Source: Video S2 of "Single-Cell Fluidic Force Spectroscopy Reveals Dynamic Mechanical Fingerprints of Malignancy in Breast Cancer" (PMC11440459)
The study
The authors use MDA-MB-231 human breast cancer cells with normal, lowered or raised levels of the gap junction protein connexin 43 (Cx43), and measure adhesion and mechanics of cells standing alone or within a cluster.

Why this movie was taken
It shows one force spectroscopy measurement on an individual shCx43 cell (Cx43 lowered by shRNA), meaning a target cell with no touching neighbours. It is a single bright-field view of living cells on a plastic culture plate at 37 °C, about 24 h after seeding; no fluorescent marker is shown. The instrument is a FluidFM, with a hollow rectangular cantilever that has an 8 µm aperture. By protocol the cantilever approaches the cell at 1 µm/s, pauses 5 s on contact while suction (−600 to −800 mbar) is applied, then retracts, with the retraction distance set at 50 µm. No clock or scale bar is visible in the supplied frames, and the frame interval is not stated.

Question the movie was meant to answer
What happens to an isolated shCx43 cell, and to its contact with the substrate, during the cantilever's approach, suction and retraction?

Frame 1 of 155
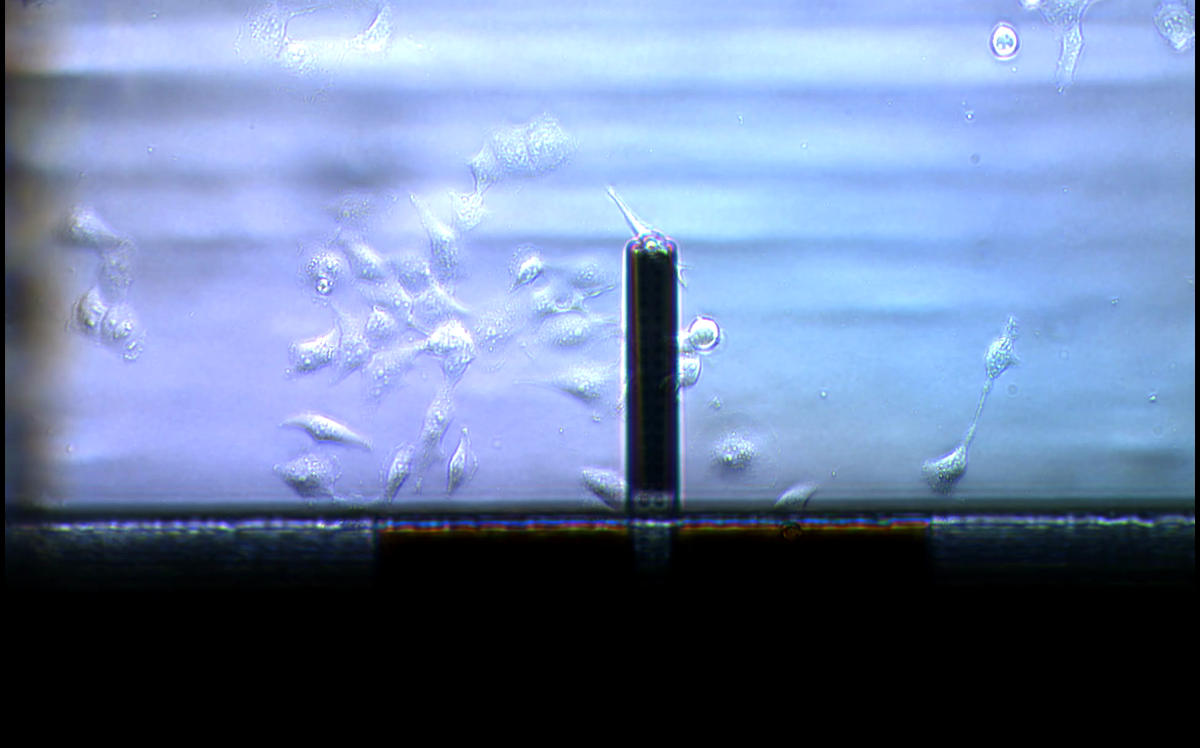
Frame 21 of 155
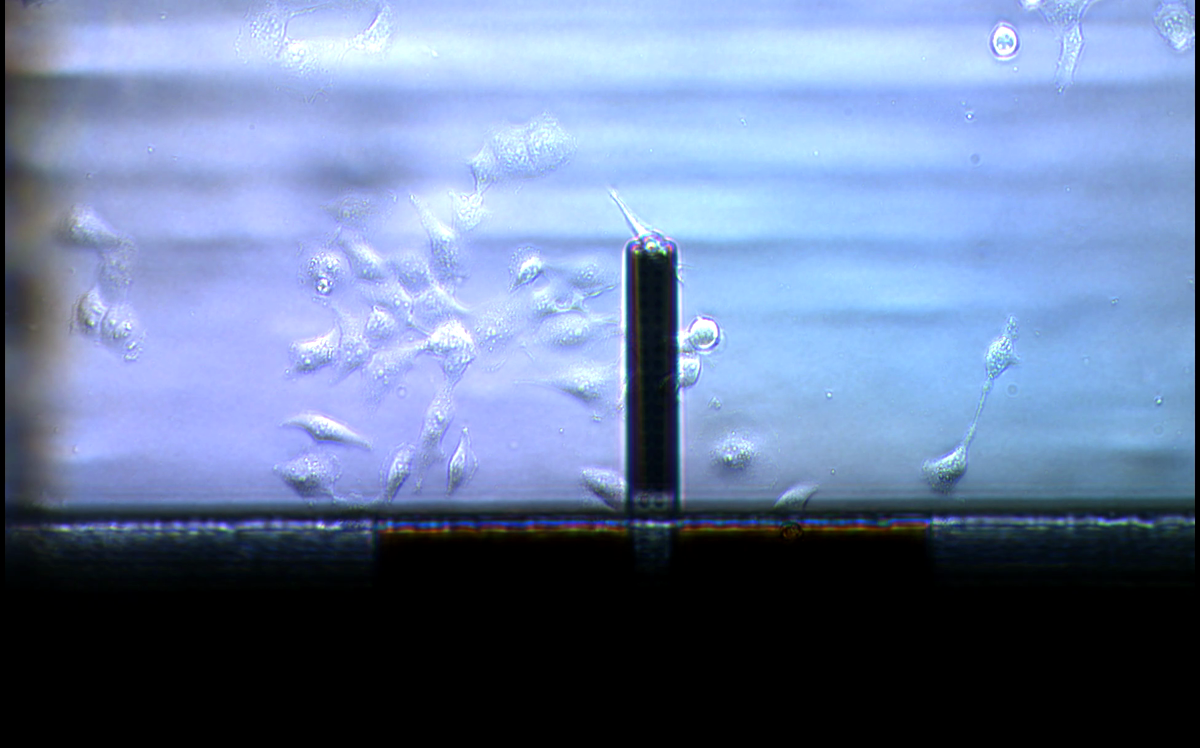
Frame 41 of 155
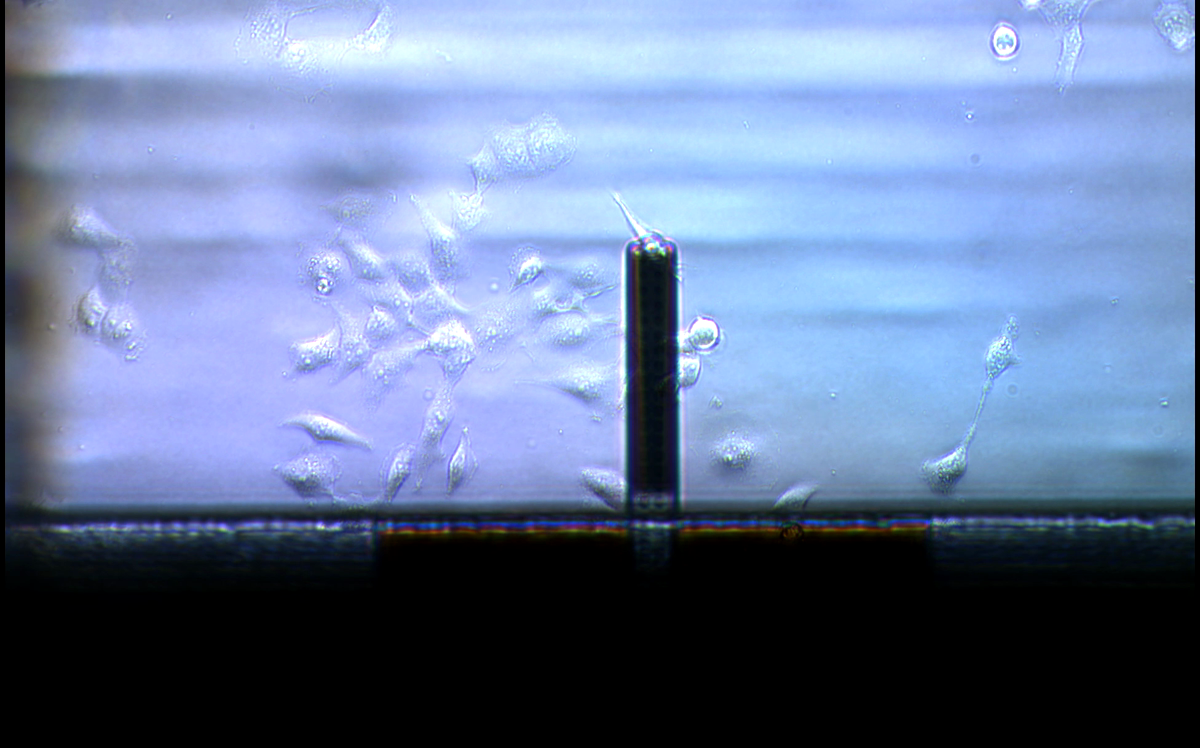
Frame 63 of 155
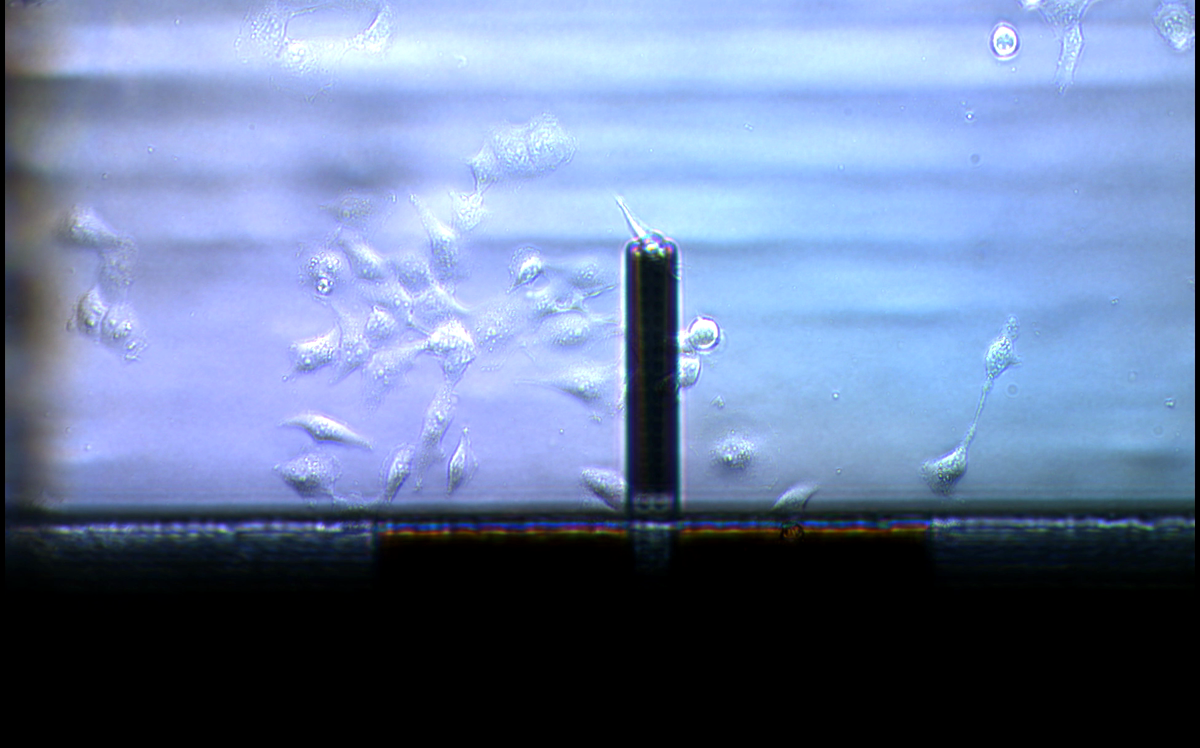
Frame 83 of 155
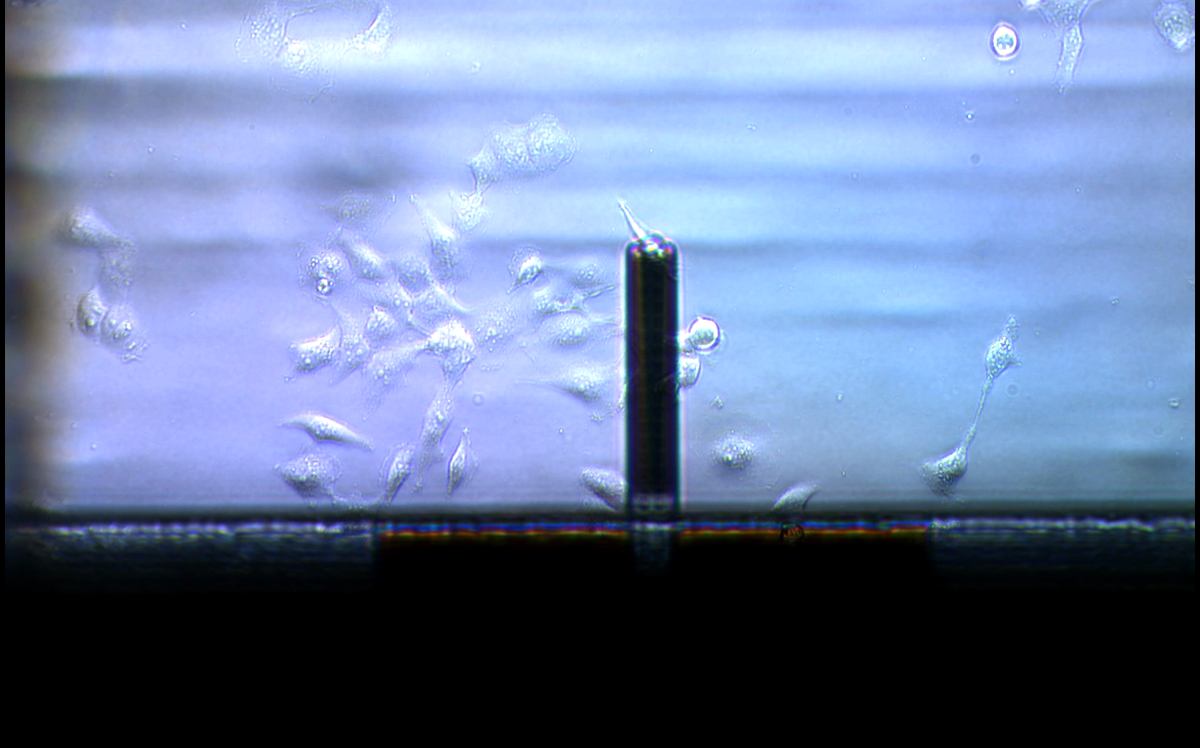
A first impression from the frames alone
Change in shortening rate may mark when the process tip let go. Seen in frames: the probe rises steadily, but the notes' estimates of process shortening over near-equal intervals go about 1/15, 1/15, 1/10, then 1/20 and 1/25. The rate peaks around frames 41-63 and then falls before the probe halts. Inference from geometry: a stiff process whose base is lifted while its tip slides on the plastic should shorten faster and faster in projection, as seen early. It should not slow while the lift continues. The slowdown could therefore mark the tip leaving the plastic, or a switch from easy peeling to better-held contacts. This would place a silent, recoil-free release in mid-retraction, long before the plate slide exposes it. The slowdown is built on small displacements in a single projected view, so it is a lead and not a result.

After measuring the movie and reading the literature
Lifted cell's trailing arm slows its shortening
As a probe lifts one breast cancer cell off plastic, its long trailing arm shortens at a nearly steady pace and then about half as fast while the lift continues, but the movie cannot show whether that change marks the arm's tip letting go.

What counts against a release comes first. The tests it needs mostly failed or could not be run: no early acceleration, a failed sliding-rod fit, no focus step near the tip, and no force curve or calibrated height for this cell.

The question is whether the pace at which a lifted cell's long process shortens reveals when its tip let go of the plastic. I could follow one process of one cell. It points beyond the lever tip from frame 1 to the end.

The distance from aperture to tip falls from 77.4 to 59.1 px by frame 113. It is close to steady, then about halves near frame 70: -0.211 to about -0.095 px/frame, break range 66-75. A second feature near the tip and two other thresholds agree within four frames; all four later ten-frame rates are below all five earlier ones. The plate stays in focus and still. The chip shadow, the best available proxy for lift, moves almost linearly until about frame 98. The lever's edge blur flattens earlier, so lever height is less sure. The slowdown itself is real.

The rest of the first note is weaker. Loss is 4.5 px in both 21-41 and 41-63, and the fastest rates come earlier. A smooth sigmoid fits as well as a corner, and compression blurs timing.

On cause the evidence splits. If the chip proxy's range in the wild-type movie represents 50 um, a tip still on the plate would need the process to stretch from 58 to 66 um after frame 61, favouring lift-off. At 35 um no stretch is needed. When the plate is slid, the tip first goes with it (10.4 against 11.4 px in x, frame 115), then lags far behind, and barely springs back. Weak contact or friction would give this; drag on a free, soft process might too. Near-tip fringes change gradually, which fits a slow handover better than an event, but weakly.

None of five other movies repeats the measurement. In the wild-type single cell two processes withdraw in sequence, with no rate curve.

The paper reports peak force, its distance and multiple ruptures, and Figure S3 draws edge processes stretched before release; I found no process tracking. Contacts outlasting the lever's force signal are already reported with FluidFM and traction microscopy. This is a modest, real slowdown in one process, cause undetermined; silent release is about one in five.

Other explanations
1. Tip left the plastic near frames 60-75 (first reader), about 20%. FOR: if the WT proxy range equals 50 um and the scale is 0.73 um/px (both assumed), a tip-on-plate process keeps a 3D length of 56-58 um to frame 61, then would have to stretch to 66 um by frame 113; near-tip fringes late in the lift come to look more like those of the raised shaft. AGAINST: with a 35 um range no stretch is needed (56.8 to 53.1 to 55.6 um) and with 25 um it would shorten; no early acceleration; sliding-rod fit fails; no focus step at 60-75; the tip goes with the plate at the start of the slide (10.4 of 11.4 px in x, frame 115).
2. Tip still weakly held or rubbing until the slide, with better-held contacts slowing the peel, about 25%. FOR: that co-movement, little spring-back after the plate stops (19.3 to 16.8 px in x, frames 123-155), D growing 56.5 to 63.4 px during the slide. AGAINST: by frame 123 the plate had moved 33.7, -56.5 px and the tip 19.3, -12.3 (ratio .31), so it was not firmly anchored by then; fluid drag could also move a free soft process.
3. Measurement or lift artefact, about 5%. FOR: lever edge blur flattens; codec. AGAINST: four tip definitions agree; chip proxy linear to about 98.

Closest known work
Nearest: PMC10103301 (opened at passages), FluidFM with traction microscopy on HeLa cells: lever force returned to 0 while residual foci of substrate deformation persisted, implying adhesions still interacting. Same: contact can outlast the force signal. Differs: traction readout, other cell line, no process-length curve. Left as new: only an optical length curve for one process, with a mid-lift slowdown of unknown cause. PMC3527581 (opened at passages): HeLa FluidFM detachment with multiple unbinding events/tethers over 24 um; no optical process tracking in the passages. PMC6952389 (opened at passages): only an introductory passage returned. PMC9095720, PMC12996985: search hits only, not opened.

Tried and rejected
Sliding-rod fit: RSS 202, parameters at their bounds, so that model with linear lift is not supported. Tip focus test: cross-section 3-9 px behind the tip against 14-20 px and the base: gradual change, no step at 60-75; the jump in fringe separation between frames 51 and 61 (15.5 to 9.75) is a switch in which minimum was picked, and the background stripe confounds early frames, so it is weak evidence. Arc length at threshold 12 jumped between features. Phase correlation in the slide was wrong; the 'far' and 'up' templates locked to stationary shading; the left cell group was used instead. The second strand at the lever's right edge was too hidden to serve as a replicate. Frame 116 tip detection failed and was left out.

